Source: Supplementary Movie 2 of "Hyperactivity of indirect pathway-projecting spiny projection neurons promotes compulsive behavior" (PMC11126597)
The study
The authors image calcium activity in the central striatum of freely moving Sapap3-knockout mice, a model of OCD-relevant behaviour that grooms excessively, and of wild-type littermates. They ask how different classes of spiny projection neurons (SPNs) behave around grooming.

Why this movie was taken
It is an example recording from one representative D1-Cre mouse in a 40 min baseline grooming session; whether it is Sapap3 knockout or wild-type is not stated. Cre-dependent GCaMP6m (brighter when calcium rises) is expressed in D1-SPNs and viewed through a 500 µm GRIN lens with a head-mounted one-photon microscope. Left: raw fluorescence (grey). Right: signal extracted with CNMFe, in false colour; no colour scale is given. The lower half of the frame is black in the first and last frames. The printed clock runs from 0.10 to 2395.30, evidently seconds; playback is 8x. There is no scale bar. The mouse's behaviour is not shown and grooming is not marked in the frames seen.

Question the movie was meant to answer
Can activity of individual D1-SPNs be picked out from the raw recording, and where and when in the field does it occur during the session?

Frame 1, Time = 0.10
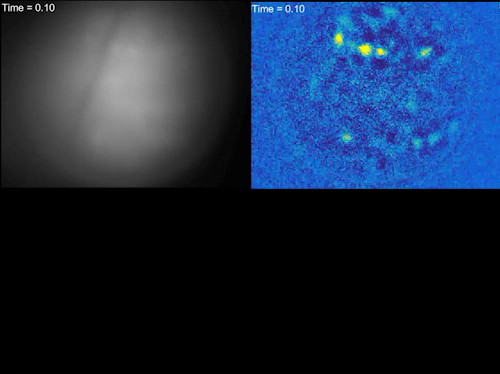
The cells being filmed are D1-type spiny projection neurons of the central striatum, inhibitory output neurons that form the direct basal ganglia pathway. They are known to rest at hyperpolarised potentials and fire sparsely, when convergent glutamatergic input from cortex and thalamus depolarises them, with dopamine acting through D1 receptors to tune that response. Spiking opens voltage-gated calcium channels, so GCaMP6m brightens and fades over roughly a second, a slow proxy for firing. SAPAP3 is a postsynaptic scaffold at these excitatory synapses, which is why its loss could alter how SPNs are recruited around grooming. The recording will test which individual neurons become active, and when.

At the start, only a small subset of the D1-SPNs has raised calcium. The extracted signal shows three strong, soma-like spots close together, a fourth farther along the same side, and weaker ones mainly across the field; elsewhere there is no clear activity. In the raw view, diffuse fluorescence, probably from out-of-focus cells and neuropil, nearly hides them, though two faint brightenings roughly match two of the strong spots. The oblique dark band is probably a blood vessel absorbing light. One frame cannot show whether these transients are rising or decaying, and behaviour is unknown.

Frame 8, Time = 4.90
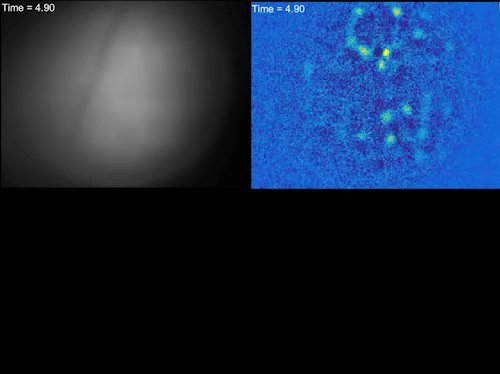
The set of active D1-SPNs has largely turned over within 4.8 s. Two of the strong cells from the start, the outermost of the close group and the more distant one, have fallen to background, while a third in the group has dimmed but still has raised calcium. The brightest cell now lies beside the group's last member; it may be that same neuron or a close neighbour. New soma-sized signals have appeared next to it, near the field's edge, and in the previously quiet central part, several of moderate strength.

The gap spans several GCaMP6m decay times, so this fits brief, separate firing episodes, probably as cortical and thalamic input shifts to different SPNs. Inhibition between SPNs could also help keep activity sparse. Slight tissue movement could offset a cell but not explain the whole change, since the vessel barely moves. In the raw view, only the brightest cell has a faint match, so the extraction still carries most of the cellular evidence. Any link to grooming is unknown.

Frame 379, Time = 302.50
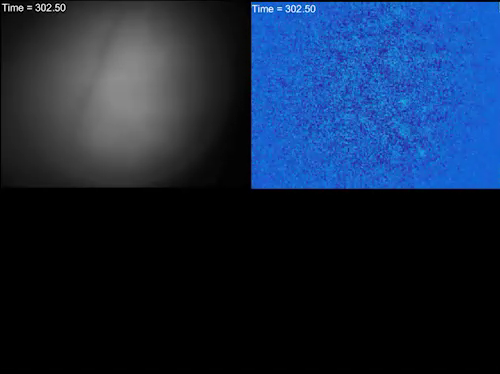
The D1-SPN population has fallen nearly silent: the roughly ten cells with raised calcium at 4.90 s are back at baseline, leaving only two or three faint signals in the central and lateral field. This was not one long decline. Firing came in waves, with about ten or more soma-sized signals at 91.30, 124.90–129.70 and 240.10 s and few or none at other times. At 129.70 some fourteen cells were raised across the field and diffuse raw fluorescence stood about 25% above its baseline, more than at the start; by 134.50 only one or two weak cells remained.

Such field-wide episodes probably reflect a shared cortical and thalamic volley, and the quiet moments cells held near their hyperpolarised resting potential when that input is weak. In head-fixed mice, dSPN calcium events are very rare during immobility and rise sharply at movement onset [PMC8163504], but behaviour here is unseen. The vessel moves by only a small fraction of a soma's width, so loss of focus is unlikely. A faint ring at the lens edge at 129.70 suggests imperfect background subtraction, so its weakest patches are uncertain. The slightly dimmer raw baseline fits bleaching plus less background activity.

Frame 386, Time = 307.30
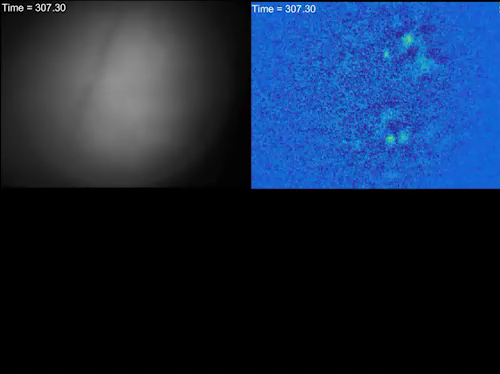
A new set of D1-SPNs has been recruited within 4.8 s, ending the near-silence. Two soma-sized signals, one strong and one smaller, have appeared toward one edge of the field, with a broader, weaker patch beside them. A separate side-by-side pair is active toward the opposite edge, next to another dim patch. The faint signals of 302.50 have mostly gone, though one lay close to this pair and could be the same neuron.

The quiet state was therefore quickly reversible, probably as renewed cortical and thalamic input depolarised particular SPNs enough to spike. In other recordings, nearby SPNs are often co-active, perhaps through shared input; the two groups here are compatible with that, but one moment cannot establish it. The broad patches may be deeper, out-of-focus cells or dendrites. Dark areas beside active cells probably reflect background subtraction, so they are not evidence of inhibition. The raw view still resolves no clear somata, and the vessel stays nearly in place, so movement is an unlikely cause.

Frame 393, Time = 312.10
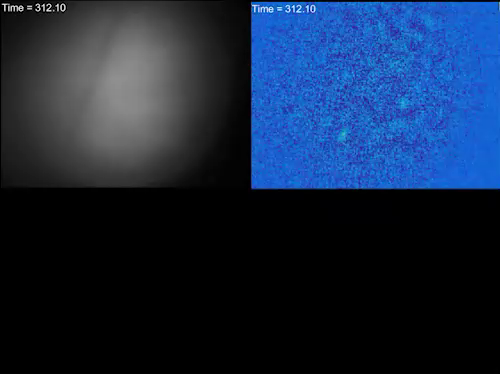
The D1-SPNs recruited at 307.30 have returned to baseline within 4.8 s, so that episode was brief and the population is almost quiet again. Both groups have gone, including the strongest cell near one edge and the side-by-side pair toward the opposite edge. Only two weak, soma-sized signals stand out: one in the central field and one well to the side of the former pair. The central one lies where a faint signal sat at 302.50, with baseline between, so it is probably one neuron weakly active twice; the other is probably a different cell, either starting to fire or recovering from spikes between these frames.

The loss fits spiking having stopped, after which calcium is pumped out and buffered and GCaMP6m dims within a few seconds. Excitatory drive to these cells has probably lapsed; inhibition from interneurons or other SPNs could contribute but is not measured. Diffuse raw fluorescence is also slightly lower, perhaps because out-of-focus cells and neuropil are less active; bleaching would be slow for this interval. The vessel holds its position, which argues against lost focus.

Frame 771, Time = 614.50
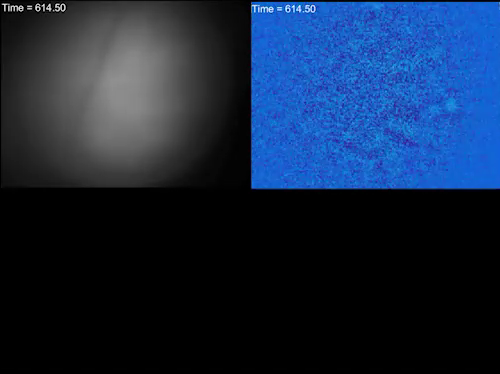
The D1-SPN population passed through a series of broad bursts and is almost silent again. After small, changing groups, recruitment built up from about 398.50 and peaked at 412.90, when some fourteen soma-sized signals spanned the field; only one weak cell was left by 417.70. A second field-wide burst at 460.90 had about twelve signals and brightened diffuse raw fluorescence by roughly 23%, more than at 412.90, yet only two cells remained 4.8 s later. Groups of eight or nine followed at 484.90 and 494.50, then mostly a few cells at a time. Now one faint patch remains near one edge, close to a weak signal of the 412.90 burst, so it may be the same neuron firing again.

Wide recruitment probably reflects a strong, shared cortical and thalamic volley, perhaps boosted by dopamine. The first burst grew over about 15 s but both ended within 4.8 s, so drive to most cells must have been withdrawn almost together, with inhibition possibly helping. In other recordings, dSPN activity rises sharply at movement onset [PMC8163504], but behaviour here is unseen. At 412.90 a small raw spot matches a central extracted cell, which supports real calcium entry, and the vessel shifts little.

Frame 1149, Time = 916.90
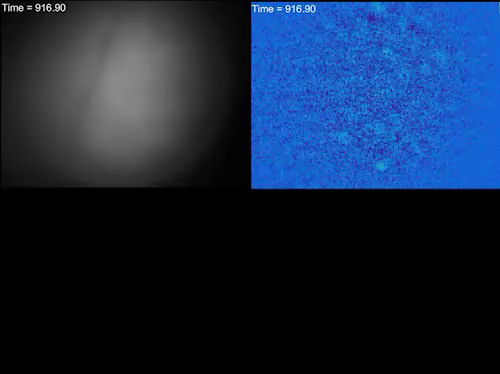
The D1-SPN population went through repeated broad recruitment and is sparse again. About nine soma-sized signals were raised at 667.30, one far stronger than the rest, and similar numbers at 715.30 and 744.10, each led by different cells. The largest burst grew over about 10 s from a few cells at 782.50 to some fourteen at 792.10, concentrated toward one edge, with diffuse raw fluorescence about 15% above baseline; only four cells were left at 796.90. Small groups continued, several with one or two strong members up to about 855 s, before mostly weak signals. Now one modest cell near the field's edge stands out among several faint patches.

That cell sits where one was active at 667.30, and a fainter patch matches a position active at 715.30, so some neurons fire repeatedly. Their recurrence in the same places supports fixed individual cells rather than noise. The bursts probably reflect strong excitatory drive reaching different subsets, as expected if cortical and thalamic inputs converge differently on each SPN. The tissue shifted slightly around 792.10, by about a tenth of a soma's width, too little to create compact cells but enough to affect weak patches. Any link to grooming is unresolved.

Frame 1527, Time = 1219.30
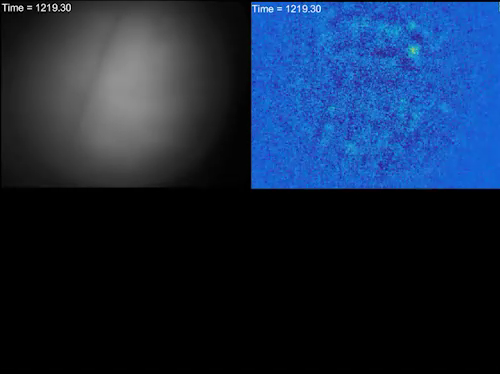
The D1-SPN population alternated between near-silence and abrupt bursts, and is now partly active again. About eleven soma-sized signals appeared at 945.70, with diffuse raw fluorescence about 18% above baseline, although only two cells were raised 4.8 s before and after. Eight were active at 1051.30, and almost none at 1070.50. From one cell at 1099.30, some thirteen were recruited by 1104.10, four remained at 1108.90, thirteen were raised at 1113.70 with two dominant, and activity dwindled to two by 1128.10. The population was silent at 1171.30, but a strong cell fired 4.8 s later. Now one fairly strong neuron stands out near one edge, with a weaker one beside it and several faint patches.

Excitatory input probably arrives in episodes, each bringing a different subset of SPNs to spike threshold. The two peaks 10 s apart, led by different neurons, suggest successive volleys rather than one sustained ensemble. The present leader is offset from the cell active at 1017.70 and close to ones active at 1200.10–1204.90, so it may be a neighbour or one of those firing again.

The vessel looks slightly sharper than at 916.90 but has moved by less than a tenth of a soma's width, so motion is unlikely to explain the compact, bright cell. Behaviour is unseen.

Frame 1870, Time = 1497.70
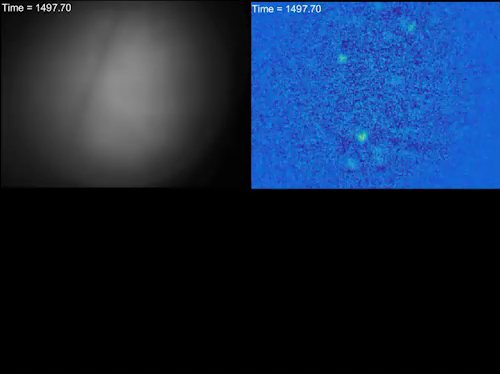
The D1-SPN population went through another stretch of irregular recruitment and settled back to a sparse state. About ten signals were raised at 1252.90 and again at 1324.90, and about six at 1267.30 and 1310.50. At other moments one or two neurons dominated, as at 1281.70, 1334.50 and 1444.90. Groups of five to seven continued at 1368.10, 1420.90 and 1478.50, separated by near-silence. The population was silent at 1488.10; now three compact signals and a few faint patches remain.

One of the three fired strongly at 1492.90 and is now about half as bright, so it is probably a decaying or renewed transient in one neuron; its position also matches the weaker partner seen at 1219.30. Another was faintly active at 1310.50, and a further neuron recurred at 1310.50 and 1401.70. The brightest central cell at 1267.30 and 1310.50 lies almost in the same place, so it may be one neuron or a close neighbour. Some cells thus rejoin without the whole ensemble returning, which suggests each SPN is driven by its own, partly overlapping set of cortical and thalamic inputs. An elongated band at 1368.10 is too long for a soma and may be residual background. The vessel barely moves, and behaviour remains unseen.

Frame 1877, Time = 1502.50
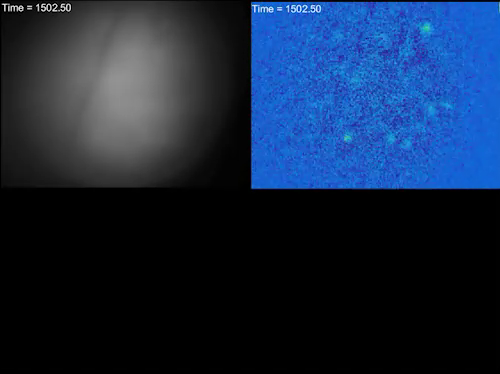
The active D1-SPNs have been replaced within 4.8 s while the population stays sparse, so the overall level of activity hides a fast change in which cells are firing. All three compact signals of 1497.70 are back near baseline. Two other soma-sized signals now stand out, each more than a soma's width from one of the earlier cells. They are displaced in opposite directions, which a sideways shift of the tissue could not produce, so they are probably neighbouring neurons. Several weaker signals have also appeared, including two adjacent pairs toward one side, perhaps cells just starting to fire, fading or lying deeper.

This fits weak excitatory drive that brings a few SPNs at a time to threshold, with cortical and thalamic input moving among cells even between the broad bursts. Lateral inhibition could help but is not measured. The vessel looks slightly sharper, so a small focus change may contribute to the faintest patches. The raw view resolves no matching somata.

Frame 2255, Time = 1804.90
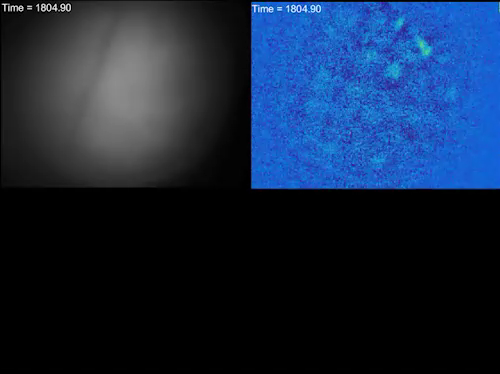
The D1-SPN population was recruited repeatedly in this interval, with different neurons leading each time, and is still moderately active. About nine cells were raised at 1512.10 and ten at 1531.30, falling to two weak ones 4.8 s later. After a quiet stretch around 1550.50, eight or more were active at 1598.50, none clearly at 1608.10, and about sixteen at 1617.70, the most widespread recruitment so far; one remained at 1622.50. One neuron dominated at 1641.70, with a matching small spot in raw fluorescence, and another led at 1728.10–1732.90. Now a close pair of signals, possibly adjacent neurons or one soma with a proximal dendrite, stands out near one edge, with another compact cell and a broader, probably deeper one.

The dominant neuron of 1651.30 was strong again at 1752.10, in the same place and with the same elongated shape, although its companions had changed. One cell can therefore rejoin different ensembles, probably because its cortical and thalamic inputs only partly overlap with its neighbours'. The repeated rise and collapse of the population within about 5 s probably reflects brief volleys rather than sustained drive. The current pair is offset from the strongest cells of 1502.50 and 1752.10, so it probably represents other neurons. The vessel moves little, and any link to grooming remains unknown.

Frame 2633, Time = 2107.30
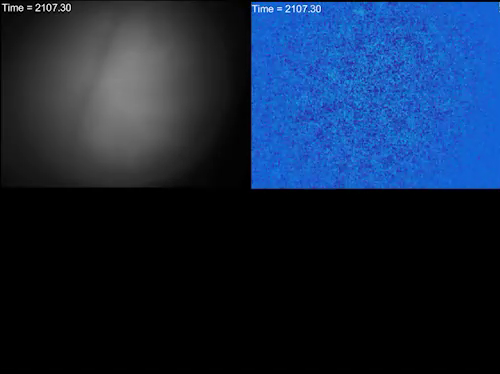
The D1-SPN population went through a cluster of strong bursts and then ran down to near-complete silence. Three well-separated neurons were active at 1852.90 and none clearly at 1862.50, but about fifteen soma-sized signals were raised at 1867.30. Only one remained at 1876.90; nine cells followed at 1881.70, mostly toward one edge, and twelve at 1886.50, led by others toward the opposite edge. The population was quiet at 1891.30, another strong neuron led at 1896.10, and all were quiet again at 1900.90. Smaller groups followed, with one compact cell leading at 1953.70, a cluster near one edge at 2006.50 and one strong cell at 2040.10.

Three recruitments within about 20 s, with near-silence or changed leaders between them, suggest a rapid series of cortical and thalamic volleys reaching partly different SPNs. The leading cells at 1953.70 and 2054.50 occupy the same spot, which was near baseline in between, so this is probably one neuron firing twice. Another, weak at 1953.70, was stronger at 2006.50.

Now that drive has probably lapsed across the field, leaving these cells near rest. Raw fluorescence was brighter at 2006.50 and is now dimmer; that rise and fall suits changing background activity better than bleaching alone. The vessel remains in place. Whether the silence accompanies rest, grooming or something else is unknown.

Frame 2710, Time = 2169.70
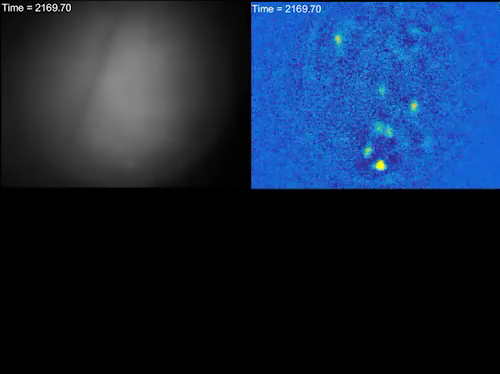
The D1-SPN population came out of its lull in separate bursts, and a new group is active now. Only weak, isolated signals appeared for about 20 s. At 2131.30 diffuse raw fluorescence rose by about 12%, with a few cells and broader patches toward one edge. The field was almost quiet at 2136.10, about twelve soma-sized signals were raised at 2140.90, and none stood out at 2145.70. Small, different groups followed at 2150.50, 2155.30 and 2160.10 before another quiet moment at 2164.90. At 2169.70 about seven soma-sized signals stand out, most of them clustered toward one edge, including an adjacent pair and one dominant neuron.

Excitatory drive probably returned as a series of brief volleys, each reaching another subset of SPNs. The 2140.90 burst, bracketed by quiet on both sides, rose and ended within about 10 s. The present clustering could reflect shared cortical or thalamic input to neighbours, but one moment cannot test that.

The dominant cell has a small matching spot in raw fluorescence, so its activity can be picked out without extraction, supporting real calcium entry. It lies where a cell fired at 667.30 and 945.70, so it is probably a repeatedly recruited neuron. The vessel barely moves, so displacement would not replace one set of cells with another. Behaviour remains unseen.

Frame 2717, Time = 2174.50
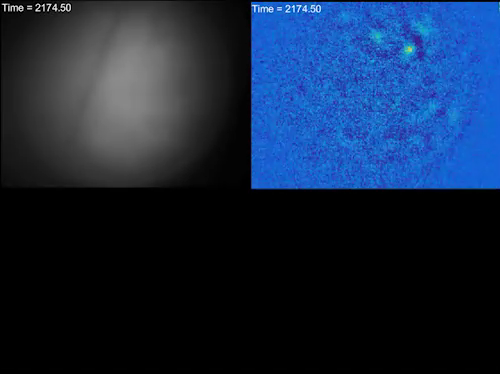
The D1-SPN group active at 2169.70 has fallen silent within 4.8 s, and a smaller set has been recruited on the opposite side of the field. All seven soma-sized signals are back near baseline, including the dominant neuron, whose matching spot in raw fluorescence has also gone. One moderately strong cell now leads, with a weaker compact one nearby and a broader, probably deeper patch beside it; a very faint patch lay near the latter before.

Even the strongest cell must have stopped spiking soon after 2169.70, giving calcium time to be cleared and GCaMP6m to dim. Excitatory drive has probably moved to yet another subset, continuing the rapid exchange of small groups since 2150.50, although lateral inhibition could have helped end the earlier firing. The clustered cells falling quiet together is compatible with shared input, but separate brief transients would look the same at this sampling. The vessel hardly moves, so displacement cannot explain the exchange. Behaviour remains unseen.

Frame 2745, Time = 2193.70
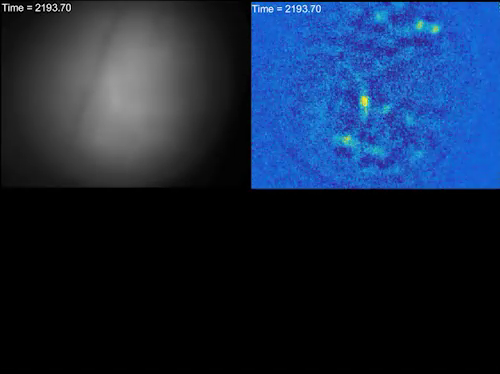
The D1-SPN population fell almost silent for about 15 s and was then broadly recruited within 4.8 s. The small group of 2174.50 was gone by 2179.30, and only one or two weak or faint cells were raised at each sample up to 2188.90. Now roughly ten signals span the field: a dominant central neuron, a strong pair near one edge, another toward the opposite edge and several weaker ones.

The abrupt, scattered onset suits a shared cortical and thalamic volley better than a gradual build-up. Raw fluorescence also brightens, with a small spot matching the dominant cell, which supports real calcium entry. Its tapering extension may be a proximal dendrite or an overlapping neighbour.

One member of the pair lies where the broad patch sat at 2174.50, so that patch may have been this neuron, weakly active, rather than a deeper cell. The vessel looks sharper, so slight motion or refocusing may add to the faint patches. Behaviour remains unseen.

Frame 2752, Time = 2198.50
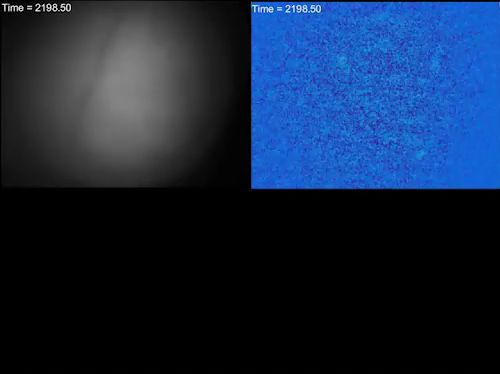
The broad D1-SPN recruitment has collapsed within 4.8 s, leaving the population almost silent. The central neuron, the strong pair and the group toward the opposite edge are all at or near baseline, and only a few faint patches remain. One lies close to a weak signal of 2193.70, so it may be that neuron's fading transient.

Because activity was still sparse at 2188.90, this field-wide episode lasted less than about 10 s, as did the one at 2140.90 and earlier bursts bracketed by quieter moments. Its scattered members falling quiet together suits withdrawal of a shared cortical and thalamic drive, so the cells return toward rest and calcium is cleared. Fast-spiking interneurons could have helped curtail firing, but they are not measured.

Raw fluorescence dims by about a tenth, and the dominant cell's spot disappears, too quickly for bleaching; background activity has probably dropped. The vessel stays within a small fraction of a soma's width, so displacement or defocus is unlikely to explain the loss. Behaviour remains unseen.

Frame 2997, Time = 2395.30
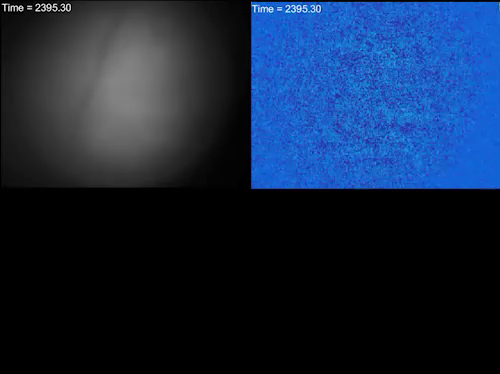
The D1-SPN population recruited many more small groups and ended the session almost silent. About six clear signals were raised at 2217.70, one dominant, and four or more at 2232.10, led by compact neurons near one another. Groups of up to five followed, with silence increasingly common between them. One strong neuron fired at 2352.10 and again, in the same place and nearly alone, at 2366.50, with only faint traces at 2361.70. About six cells were still recruited at 2390.50, one of them strong and lying where cells were active at 0.10 and 2193.70 s; 4.8 s later no soma-sized signal stands out.

The final quiet therefore reflects a pause in firing, probably from weak cortical and thalamic drive, rather than failing cells or indicator. Firing has nevertheless become sparser since the session's first third. Bleaching has dimmed the raw baseline by only about 8%, so a change in drive or in the mouse's state may contribute, though weak events could be lost to dimming. The vessel stays in place, so displacement is unlikely.

Across the session, activity came as scattered, shifting subsets with brief broad bursts, and cells rejoined at the same fixed positions throughout. Extraction separates individual D1-SPNs, whereas raw fluorescence shows mainly the strongest. Any relation to grooming cannot be judged without behaviour.

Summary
D1-SPNs are inhibitory direct-pathway neurons that rest hyperpolarised and spike when enough cortical and thalamic input converges. Spiking admits calcium, which GCaMP6m reports with a lag of about a second; single transients in SPNs probably reflect bursts of spikes [PMC8163504]. Here they worked as a sparse, shifting population. A typical moment shows about two clear cells, and about a fifth of moments none. Turnover is fast: cells active at one moment are no likelier than chance to be active 4.8 s later, as seen at 307.30–312.10 and 1497.70–1502.50 s. Brief, field-wide bursts of roughly ten to sixteen cells punctuated the session, notably at 129.70, 412.90, 460.90, 792.10, 945.70, 1104.10–1113.70, 1617.70, 1867.30–1886.50 and 2140.90 s. Most lasted under about 10 s, although the one peaking at 412.90 built up over some 15 s. Clear activity fell from about 3.6 to 2.3 cells per moment between the first and last thirds, ending quietly at 2395.30 s. Episodic excitatory drive reaching different subsets probably explains this, with inhibition perhaps helping to end firing; neither input was measured.

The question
Yes with extraction, only partly without it. Extracted transients recur at about a hundred fixed, soma-sized positions, far more precisely than chance, while the tissue moves by less than about a sixth of a soma's width, so they are individual neurons rather than noise. In raw fluorescence the strongest cells have matching spots, as at 547.30, 1641.70, 2169.70 and 2193.70 s, but most weaker ones are lost by eye in the diffuse glow. Active cells are scattered over the well-lit part of the field, and few appear beyond the vessel, which may reflect optics or expression. Activity occurs throughout the session. Diffuse fluorescence rises with the number of active cells, by up to about 25% at 129.70 s. Without marked behaviour or a stated genotype, the frames cannot relate activity to grooming or to Sapap3 loss.

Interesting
First, individual neurons rejoin changing ensembles. The dominant cell of 1651.30 s returned at 1752.10 s with different companions, and broad bursts share no more members than each cell's overall activity predicts. In another study, striatal neurons responded unreliably and distinct subsets were engaged moment by moment [PMC11057506]. Confident of the recurrence, moderately sure of the interpretation; test with sparse labelling and repeated, scored grooming bouts.

Second, bursts are synchronous: the number of active cells varies about three times more than if each cell fired independently, with both more bursts and more silences. Shared excitation, dopamine or a movement-related state could cause this; in head-fixed mice dSPN activity rises sharply at movement onset [PMC8163504]. Confident of the synchrony, unsure of the cause; test with synchronised video, accelerometry, dopamine sensing and silencing of cortical or thalamic inputs.

Third, neighbours are co-active more than distant cells, about twice the shuffled level nearby against 1.3 times across the field. That agrees with some dSPN recordings [PMC12844889], but scattered light can mimic it, and sparse labelling found no distance dependence [PMC11057506]. The move to the opposite side between 2169.70 and 2174.50 s is not a general pattern: the two sides tend to rise together, so competition between them is not supported. Low confidence; test with two-photon imaging and manipulation of local inhibition.

